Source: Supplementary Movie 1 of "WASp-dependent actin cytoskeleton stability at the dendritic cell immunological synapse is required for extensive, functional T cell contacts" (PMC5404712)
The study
The authors examine the dendritic cell side of the contact with T cells, comparing mouse bone marrow-derived dendritic cells that are wild-type, lack the actin regulator WASp, or carry a WASp that cannot be phosphorylated. They use electron microscopy, photobleaching and artificial lipid bilayers that stand in for the T cell.

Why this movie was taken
It is live imaging of a wild-type dendritic cell on a glass-supported bilayer carrying anti-MHC class II and anti-ICAM-1 antibodies. The cell expresses actin-mCherry, the only signal shown. Intensity is displayed with a 16-colour look-up table on a black background, with the highest intensity in white. Single panel, 100x objective, 37°C, 28 min; the printed clock runs from 00:00 to 28:00, and 241 frames imply about 7 s per frame. Image size is given as 81 μm2, probably meaning 81 μm per side; no scale bar. The genotype is taken from the file number and caption; a WASp-knockout movie has the same format and length.

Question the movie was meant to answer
How is actin arranged where the dendritic cell meets the bilayer, and does that arrangement change over time?

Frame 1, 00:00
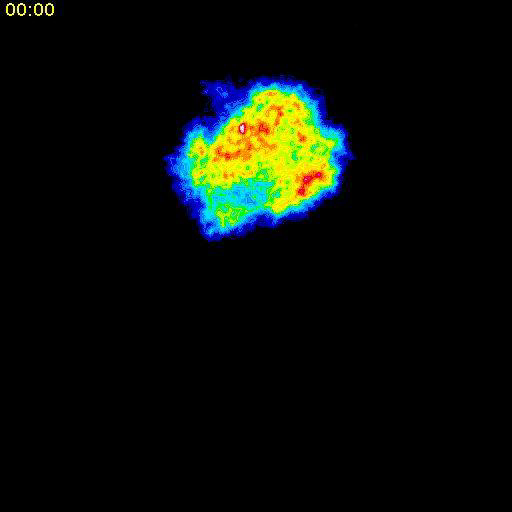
A mouse dendritic cell is gripping an artificial T-cell surface. Antibodies in the lipid bilayer bind its MHC class II and ICAM-1, standing in for the T-cell receptor and LFA-1, so any actin response here belongs to the dendritic cell alone. In haematopoietic cells generally, WASp activates the Arp2/3 complex downstream of Cdc42, nucleating branched filaments that can push the membrane out, build foci such as podosomes and restrain receptor movement. The experiment asks how a wild-type cell, with WASp intact, arranges that actin at the contact and whether the pattern lasts.

At the clock's zero the cell is already spread, roughly 30 µm across if the field is 81 µm wide, so first touch was probably earlier. Actin-mCherry fills most of the footprint as a mottled network with many small enrichments, including one very intense spot near one margin and an elongated patch near the opposite edge. A sector along one side is poorer in actin, and a dim, ragged fringe probably marks thin lamellipodia or ruffles. Actin has formed neither a single central cluster nor a complete peripheral ring. The probe reports monomer as well as filament, and cell thickness may add signal, so the strongest foci are only probable sites of dense F-actin.

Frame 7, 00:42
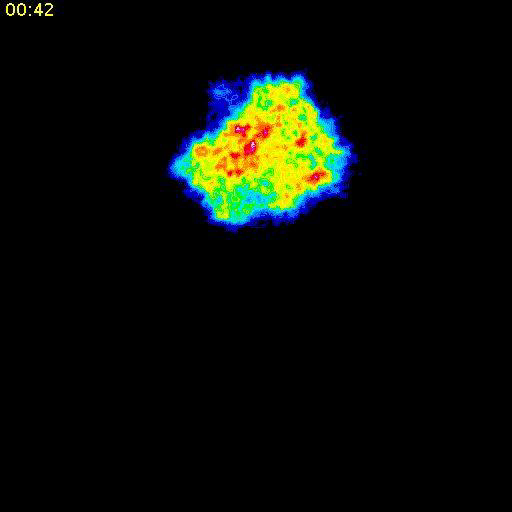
The dendritic cell is remodelling actin within a contact it already holds. Small enrichments change within one or two 7 s steps, while the regions that produce them last longer. The most intense spot weakens by 00:07, and by 00:21 its neighbourhood has become a broader cluster of several strong foci that is still there at 00:42. The elongated patch near the opposite edge first intensifies, becoming the strongest enrichment in the cell by 00:28, and then shortens to a compact spot; a small focus between it and the upper margin strengthens and wavers. Local filament nucleation balanced by disassembly, probably involving WASp and Arp2/3, would explain this, although foci may also slide or reflect folding membrane. In other dendritic cells podosome actin cores last about 3 min on average (PMC4179490), so the briefest spots are unlikely to be mature podosomes.

The margin beside the actin-poor sector withdraws by about 2–3 µm, and that sector shrinks as signal encroaches on it. Elsewhere, one side briefly extends a point and then blunts it. Actin has not gathered into one dominant centre.

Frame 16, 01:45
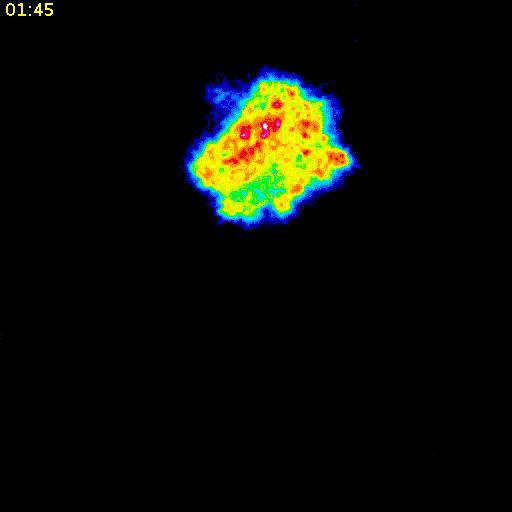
The dendritic cell keeps one region of the contact rich in actin while the individual foci inside it turn over, which suggests local control of nucleation rather than a fixed structure. One focus in the main cluster stays at nearly the same spot from 00:42 to 01:24, so some foci last longer than my earlier emphasis on 7–14 s changes implied. By 01:38 it has faded, and by 01:45 the strongest foci lie nearer the upper margin. The brief dimming at 01:03 affects much of the cell, so it may be a focus shift rather than disassembly.

The margins change unevenly. One lateral corner withdraws by about 3 µm, while the opposite side extends a dim point that later contains dense actin, perhaps as branched filaments fill a thin protrusion or as that membrane folds back. The elongated patch nearby disperses, and new foci appear in that half of the contact. The actin-poor sector persists behind a notched edge. Actin remains multifocal.

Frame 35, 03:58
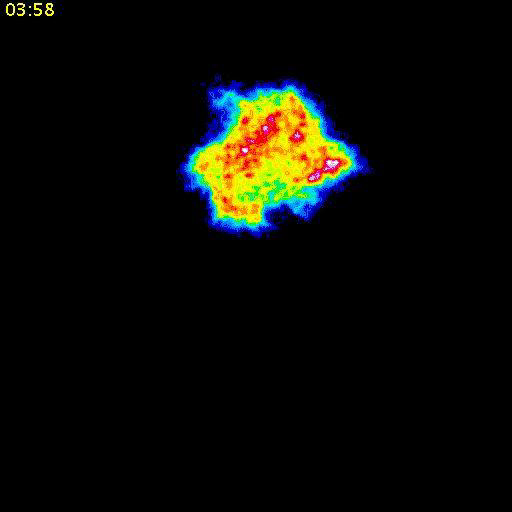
The dendritic cell keeps its actin-rich zone in the same half of the contact while the network inside it condenses and loosens. Foci crowd into a dense patch by 02:27, thin into a diagonal string by 03:16, then strengthen again. A zone that outlasts its foci fits sustained local nucleation, probably by WASp and Arp2/3, although only the knockout could test WASp's part.

A second strong site forms at the pointed lateral protrusion. Its actin is modest until 03:37, then within 21 s becomes an intense band along the edge, while the tip reaches about 1–2 µm farther than at 01:45. A burst of branched assembly is likely, but a ruffle folding back could look the same.

On the actin-poor side, the notch fills by about 02:27, but the actin rim is lost by 03:16 and a deeper notch opens beside a dim flap, probably thin membrane. The upper margin withdraws 2–3 µm. The cell is reshaping its contact, with actin still multifocal.

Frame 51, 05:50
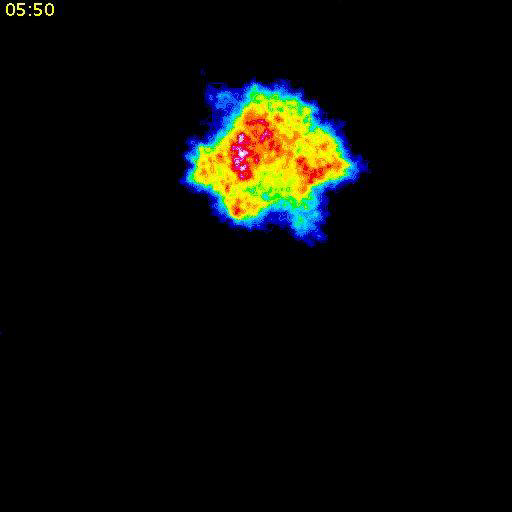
The dendritic cell is concentrating actin in one durable zone while its edge sites flare and fade. The diagonal string of foci gives way to a compact patch on one side of the contact centre. Strong foci stay there throughout, though individual spots merge, split or change within 14–21 s. Sustained local nucleation, probably through WASp and Arp2/3, fits this better than a fixed scaffold; inward flow or clustering podosomes could also contribute.

The band at the pointed protrusion shifts inward by 04:33, has largely gone by 04:54, and returns as foci at the tip by 05:15. The tip barely advances, which weakens the idea that this actin was driving sustained protrusion. The opposite corner also has only a brief enrichment, around 05:15–05:29.

Beside the actin-poor notch, the dim flap extends about 4 µm while the neighbouring lobe narrows. It is probably a thin lamellipodium, so strong actin signal does not predict where the margin advances. One dominant zone is emerging, but other enrichments persist.

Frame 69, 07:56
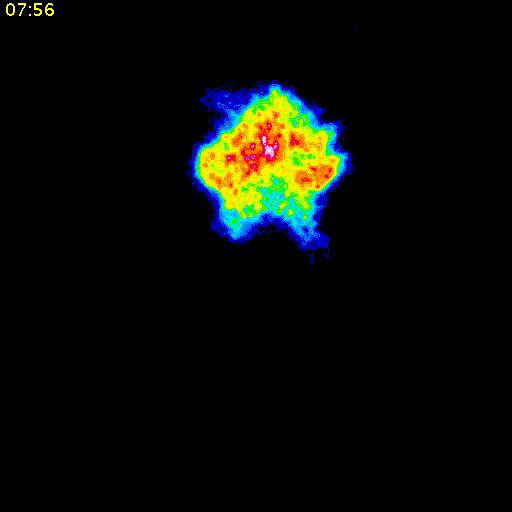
The dendritic cell gains a second preferred actin site nearer the middle of the contact, then loses and rebuilds it in the same place. At 06:32 two intense clusters flank the zone: the outer one lies close to the 05:50 patch, and the inner one about 5 µm farther in. Both break into scattered foci by 07:14–07:35, after a dimming at 07:00 that affects the whole cell. By 07:56 the strongest actin is a compact patch near the footprint's centre, within about 1 µm of the inner 06:32 cluster, while the outer site is weaker. This is a change in which site dominates, not one patch sliding inward. Renewed nucleation at a marked place, probably through WASp and Arp2/3, fits best, although inward flow could contribute.

The pointed protrusion builds an intense tip focus by 06:53, yet blunts and withdraws about 2 µm as that focus fades. This actin may therefore accompany retraction or adhesion, or mark folding membrane. The opposite corner also withdraws about 2 µm.

On the actin-poor side, the lobe loses its focus by 06:11, then extends a dim flap about 2–3 µm. Probable thin lamellipodia now flank the notch, while the actin-poor sector deepens between them.

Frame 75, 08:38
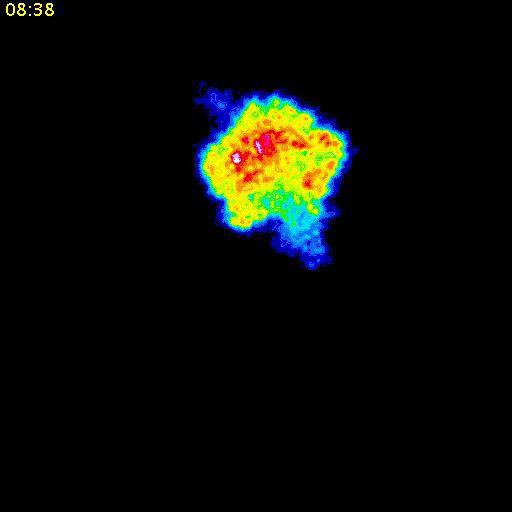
The dendritic cell loosens the compact central patch of 07:56 but keeps its site, and the outer site recovers beside it. The patch shrinks by 08:10 and breaks into scattered foci by 08:17–08:24. By 08:38 the strongest actin sits in two foci: an inner one only about 2 µm from the earlier patch, and an outer one about 5 µm from it, where the outer cluster stood at 06:32. Both sites have now lost and regained their foci, which favours repeated local nucleation, probably through WASp and Arp2/3, over a fixed scaffold of filaments.

The lateral side flares separately: a cluster intensifies within 7 s, persists through 08:17, then fades by 08:31, while a small focus at the adjacent shoulder appears and weakens.

On the actin-poor side, one flap lengthens by roughly 3–4 µm and broadens, and its actin signal rises from 08:17, probably as a thin lamellipodium fills with filaments or thickens. The opposite lobe shortens by 1–2 µm as its edge gains actin, so advance and actin density remain uncoupled.

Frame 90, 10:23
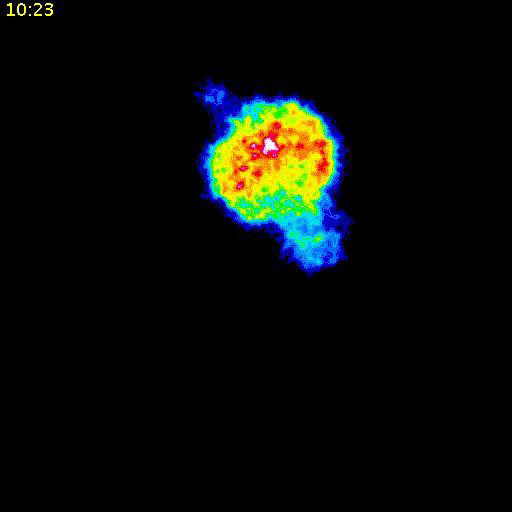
The dendritic cell is consolidating its actin into one dominant, slightly off-centre patch. The inner of the two 08:38 foci marks a site that stays enriched to within about 2 µm, while satellite foci flare and fade around it. By 09:48 several intense foci cluster there; they merge by 10:02 into a compact patch about 3 µm wide at 10:23. Patches stood at this same place at 06:32 and 07:56, so the cell is returning to a marked site rather than focusing on a new one. Clustered nucleation, probably through WASp and Arp2/3, could sustain it, with inward flow or coalescing foci contributing.

The cell body meanwhile rounds up and narrows by about 3 µm. The lobe beside the notch loses its foci after 09:13 and withdraws by 09:34, largely erasing the notch, and the lateral point blunts. Myosin contraction or loss of edge adhesion could explain this. The dim flap does the opposite: it lengthens by a further 1–2 µm, mostly by 09:06, narrows, and broadens again by 10:23, so its probable lamellipodium is controlled separately. Weaker foci remain near the lateral margin.

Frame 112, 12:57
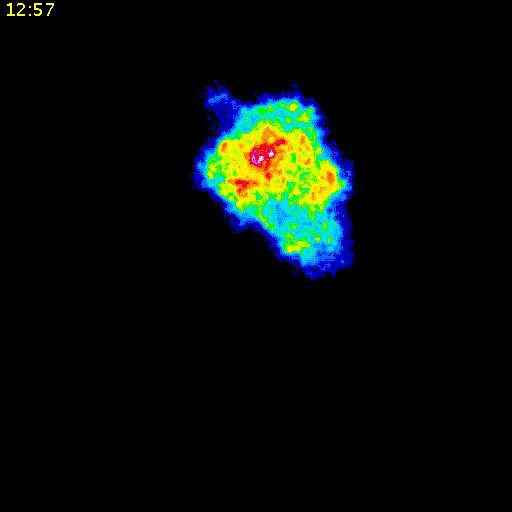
The dendritic cell holds its dominant actin site for another two and a half minutes while rebuilding what is in it, so the central focusing is durable in place but not in content. The compact patch first swells to about 5 µm across at 10:37, as the whole cell brightens, then loosens into a string of foci by 11:12, is weakest at 12:08, and recovers by 12:57 as two close foci only about 2 µm from its 10:23 position. Its fading and return at one site fit repeated nucleation, probably through WASp and Arp2/3, although the whole cell is also dimmest around 12:08–12:15, so focus may add to that dip. A second cluster about 6 µm away flares from 12:22, peaks by 12:36 and weakens, so actin is not exclusively central.

The rounding proves temporary: one upper shoulder withdraws about 2 µm and the lateral point re-forms. Meanwhile the flap broadens at its base and gains actin, with an enrichment appearing progressively farther out along one edge, yet its tip advances only about 1 µm before slipping back. The probable lamellipodium is therefore filling with filaments or thickening more than extending. Actin also thins near the upper margin, leaving the dense network more confined to the middle.

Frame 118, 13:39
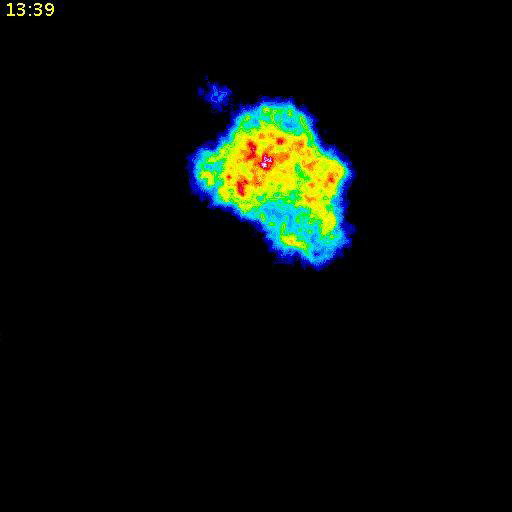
The dendritic cell's central actin site persists, but it has a recurring partner, so the contact has at least two preferred places for assembly. The two central foci intensify and merge by 13:11, then shrink to a smaller focus by 13:39, only about 1 µm from where they were. The cluster about 6 µm away brightens strongly from 13:11 to 13:25 and then weakens, at about the place where it flared at 12:29. Repeated flaring at fixed places suggests that local nucleation, probably through WASp and Arp2/3, is renewed there, although podosome-like clusters could behave similarly.

The flap's dim outer fringe withdraws about 2 µm, about half of it by 13:18, while actin builds along both flanks and leaves a poorer middle. Its probable lamellipodium is now consolidating or folding back rather than extending. Near the upper margin, the dim bridge to a small outlying patch breaks or thins below detection by 13:39; the patch may be a membrane remnant still tethered as the edge retracts.

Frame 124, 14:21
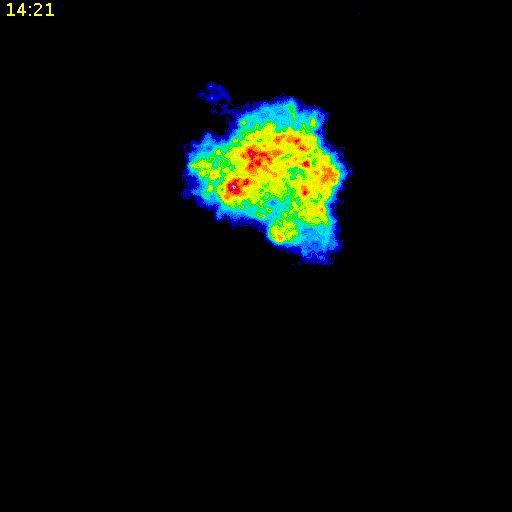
The dendritic cell rebuilds its central actin site and then partly loses it, showing how fast assembly there can be reversed. After a dip at 13:46, the small focus grows into a cluster by 14:00 and a band about 4 µm long by 14:14, then drops within 7 s. Both dips affect much of the cell, so focus changes may contribute. The partner site about 6 µm away strengthens alongside it and is the strongest spot at 14:21. Renewed nucleation at both, probably through WASp and Arp2/3, remains the likeliest explanation. The lateral point also gains and loses actin without advancing.

The flap narrows by about 2 µm on its outer side, while actin on its opposite flank gathers into a compact lobe, consistent with local retraction or folding. Dim fringes extend 1–2 µm at the upper shoulder and opposite lateral margin, probably as thin lamellipodia. Faint signal again links the outlying patch to the cell, so its bridge had probably thinned rather than broken.

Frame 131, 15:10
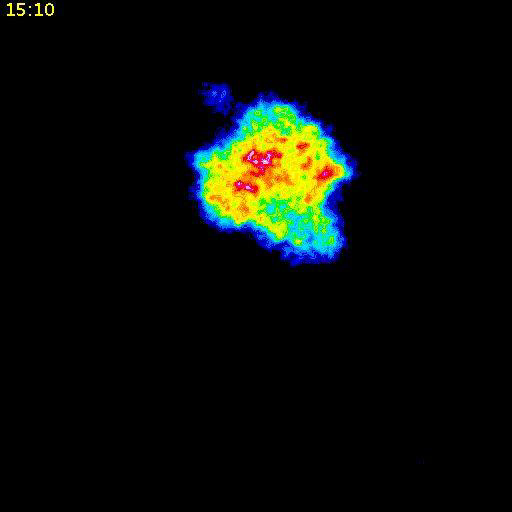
The dendritic cell now sustains both actin sites together, strengthening the case for a multifocal core rather than one exclusive centre. The central site regains intense foci at 14:28, within 7 s of the drop I stressed at 14:21, and stays within about 2 µm through 15:10. Its partner weakens by 14:42 and recovers by 14:56, when strong actin bridges the two. The partner's peak then lies about 2 µm farther inward, so it is less fixed than I suggested. Repeated nucleation, probably through WASp and Arp2/3, remains plausible, with inward flow possibly contributing.

Actin also fills the margin beside the partner, which advances about 2 µm while the neighbouring lateral edge withdraws 1–2 µm. The compact lobe on the flap's flank shrinks from 14:35 and disperses by 15:03. The flap then gains modest actin, suggesting redistribution or new assembly in its probable lamellipodium. The lateral point advances 1–2 µm with a flickering focus, leaving a concavity beside the flap, while the upper shoulder retracts.

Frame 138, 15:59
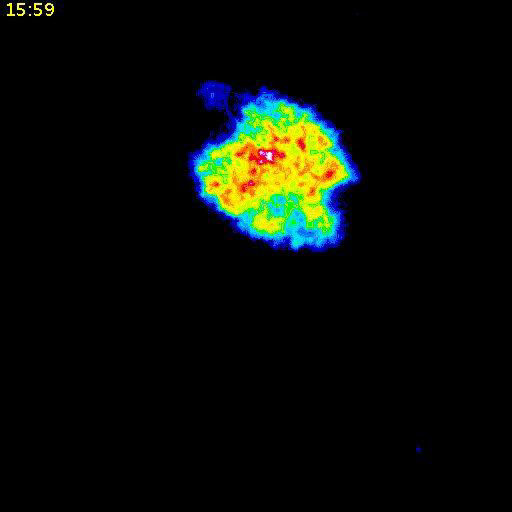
The dendritic cell shifts back toward one dominant central actin site, so the paired core of 15:10 was a passing state. The central site shrinks to a single focus at 15:17, regrows into a dense cluster by 15:38–15:52 and is smaller again at 15:59, all within about 1–2 µm. Its partner loses its peak by 15:24 and recovers only to moderate enrichment, partly strung toward the centre. Repeated nucleation, probably through WASp and Arp2/3, remains the simplest reading, with inward flow possible.

The flap withdraws its outer edge by about 2–3 µm. Its actin-poor base widens at first, then largely fills by 15:52 before partly reopening, leaving denser actin on both flanks. Filament assembly or thickening during retraction would fit, although a focus change may add to the wider brightening around 15:45. The upper lateral margin meanwhile advances 1–2 µm, while the lateral point keeps its actin but scarcely extends. A thin thread still tethers the outlying patch, supporting a membrane remnant.

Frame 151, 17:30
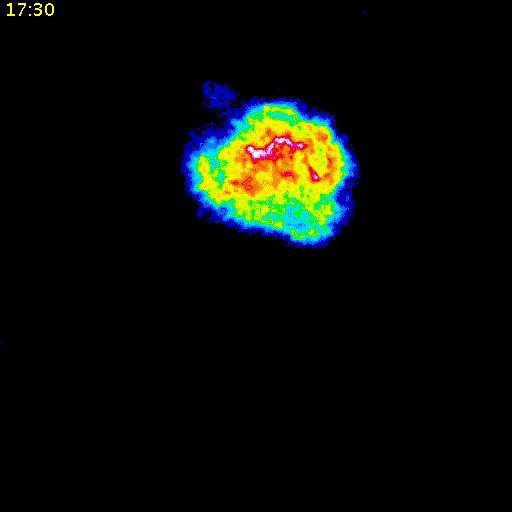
The dendritic cell enlarges its central actin site and then draws it out, strengthening the case for a lasting central zone whose internal shape keeps changing. Its focus grows into a dense patch about 5 µm across at 17:02, shrinks within 7 s as the whole cell dims, and becomes a narrow, wavy band about 9 µm long by 17:30, incorporating foci that had appeared along one side. Sustained nucleation, probably through WASp and Arp2/3, could build the patch; joining of neighbouring foci, flow or a membrane fold could give the band. The former partner breaks into a string by 16:27 and falls to moderate enrichment.

Near the lateral point, a separate focus appears by 16:13 and peaks at 16:27. It then flickers, nearly lost at 16:41 and 17:09 but back at 16:48–17:02 and as a streak at 17:30, always within about 1–2 µm. A place that regains its focus may mark an adhesion or podosome, though no adhesion marker tests this.

The lateral point blunts and the concavity beside the flap, deep at 16:48, largely fills with dim signal, probably thin membrane spreading as the contact rounds up again. The flap's flank focus is lost after 16:27.

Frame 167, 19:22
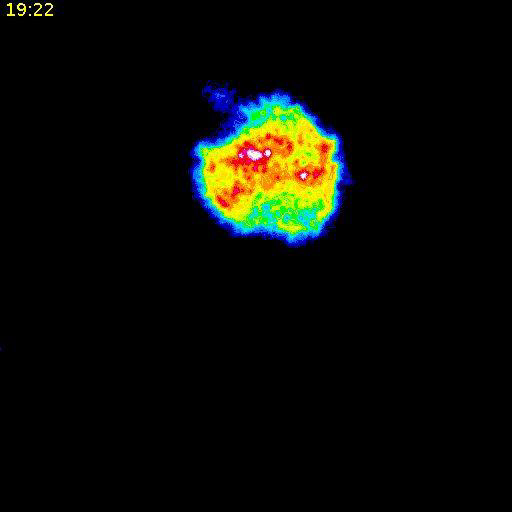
The dendritic cell condenses its central actin band back into a compact core, so the drawn-out form was transient while the site endured. The band splits by 17:51. The part nearer the margin opposite the lateral point becomes a dense patch by 18:05 and stays within about 1–2 µm through 19:22, while the other part flickers and fades. By 19:22 the patch is smaller, flanked by two small foci. Sustained nucleation, probably through WASp and Arp2/3, could maintain one part as the other disassembles, although inward contraction could also gather filaments.

The focus near the lateral point weakens by 17:51, regains strength around 18:19–18:33 and again from 18:54, and ends about 2 µm farther inward. Such return does not exclude a podosome: in other dendritic cells actin cores last about 3 min, and some re-form at the same place within a longer-lived integrin array (PMC4179490).

Near the opposite margin, actin fills the dim fringe as foci appear, fade and return. The lateral point and the flap's outer edge withdraw about 2 µm while the upper margin advances about 1 µm, so the cell reshapes its contact around a persistent core.

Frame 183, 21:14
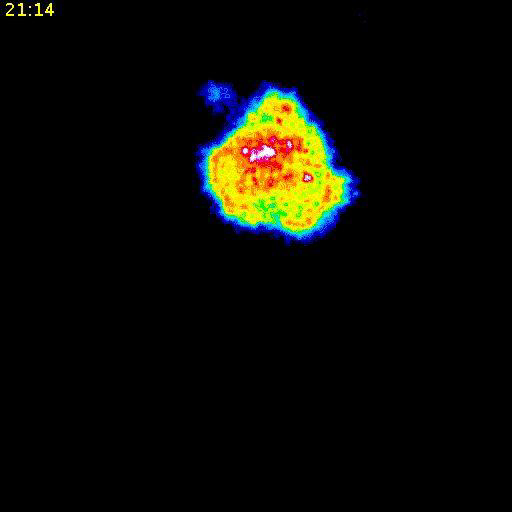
The dendritic cell takes its central actin site through another build-and-loss cycle without moving it, so the location is better conserved than the filaments in it. The core grows into a dense patch about 5 µm across by 20:18, breaks into small foci by 20:53 and re-forms by 21:14, about 2 µm from where it started. Repeated nucleation, probably through WASp and Arp2/3, still fits best, although the whole cell brightens at 21:14, so focus may contribute.

The focus near the lateral point keeps its place within about 1 µm but not its strength: it fades at 19:36 and 20:04, almost disappears at 20:46 and is strong again at 21:14. The site is stable, its actin is not, and adhesion remains untested.

Foci at the opposite margin flare by 19:57, then disperse as that edge withdraws 1–2 µm. The upper lateral shoulder retracts about 2 µm while a point re-forms below it: dim, ragged membrane at 20:39, filled with actin by 21:14. A thin lamellipodium probably extended first and then gained filaments or thickness. The actin-poor sector largely fills in the same last step, in time with the brightening.

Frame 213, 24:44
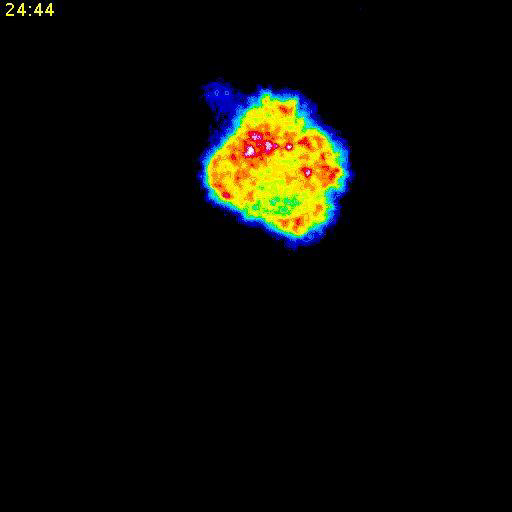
The dendritic cell loses and rebuilds its central actin core again, but as separate clusters rather than one dense patch. The core drops to weak streaks only at 22:24 and has a strong focus again 7 s later; it ends as three close foci within about 2–3 µm of where it began. The focus near the lateral point stays strong through that dip, so focus alone is unlikely to explain it, but so brief a loss is a flicker rather than disassembly of the whole site. Continued turnover with renewed nucleation, probably through WASp and Arp2/3, fits better.

The lateral focus keeps its place within about 1 µm and is strongest from 22:10 to 23:06, when it is at times the brightest actin in the cell. It then weakens, is almost lost at 23:55–24:02 and returns by 24:23, so this too is a site that refills.

The actin-poor sector reopens, but its extent changes several-fold within 7 s as the whole cell brightens or dims, so its exact area means little. The upper margin spins out a thin point by 22:45 that fills with some actin and reaches about 3 µm by 23:55, then withdraws after 24:09, probably a failed protrusion. By 24:44 the upper lateral shoulder has advanced about 2 µm with actin foci behind it, and the lateral point has blunted.

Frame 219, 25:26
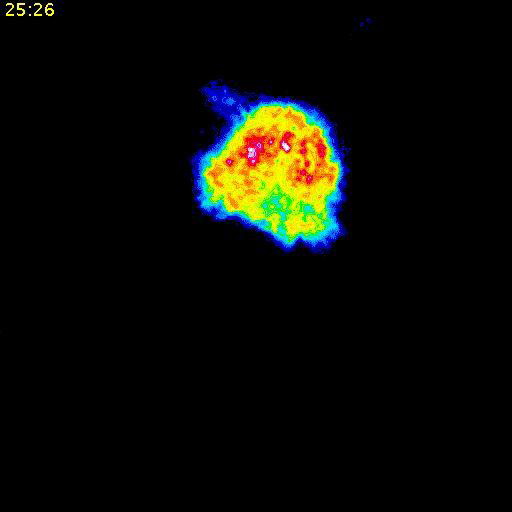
The dendritic cell keeps its core dense while the flap side is, for now, depleted. The core is briefly a loop of foci about 3–4 µm across at 24:51, drops to essentially one strong focus at 24:58 as the whole cell dims, then rebuilds within about 1 µm of its earlier place, with a separate intense focus about 6 µm away by 25:26. Part of that loss may therefore be focus, but the core focus itself stays bright while its neighbours fade, and at 25:12 the core is strong while the actin-poor sector has widened, so the two regions can differ independently of overall brightness. Renewed nucleation, probably through WASp and Arp2/3, would keep the core supplied.

The focus near the lateral point flares at 25:05, when the whole cell brightens again, weakens within 7 s and gives way to scattered foci by 25:26, so its actin is short-lived even though its place recurs.

The flap and the opposite lower corner lose their foci, then extend dim fringes 1–3 µm from 25:12, probably thin lamellipodia. The upper margin withdraws about 2 µm and its shoulder concavity fills, rounding that side.

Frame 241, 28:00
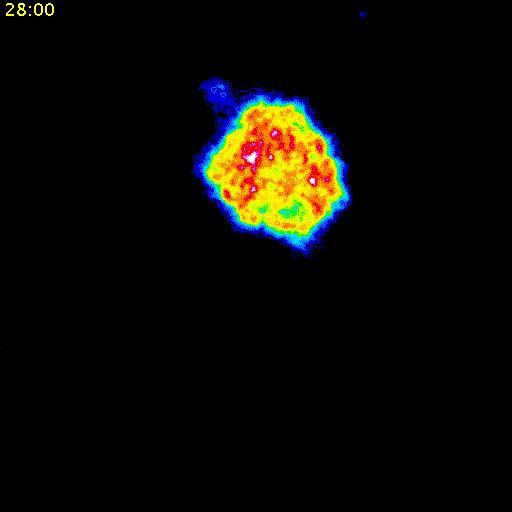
The dendritic cell ends the recording with its off-centre actin core still in place, having rebuilt it once more. The core stretches into a string of foci by 26:15, thins to two small foci by 27:11, then becomes an intense compact patch by 27:32. By 28:00 it is smaller, within about 1 µm of its 25:26 position and ringed by satellites. Repeated nucleation, probably through WASp and Arp2/3, still fits best.

The separate intense focus of 25:26 is gone by 25:54. The lateral site re-forms at 25:33, stays strong for about 40 s and ends at 26:15 as a cluster shifted about 2 µm toward the margin; it is almost gone by 26:29 and strong again at 28:00, so it looks like a preferred assembly site more than one lasting podosome.

The upper margin pushes a dim sheet about 2–3 µm toward the outlying patch at 26:15–26:29, joins it, and later withdraws, so this patch still has membrane to connect to. The actin-poor sector partly fills at 26:15 and 28:00, when much of the cell brightens. The flap's outer edge withdraws about 2 µm while the adjoining lower margin advances about 1 µm, rounding the contact. Over 28 minutes, this cell keeps a dynamic, multifocal actin zone; WASp's role needs the knockout comparison.

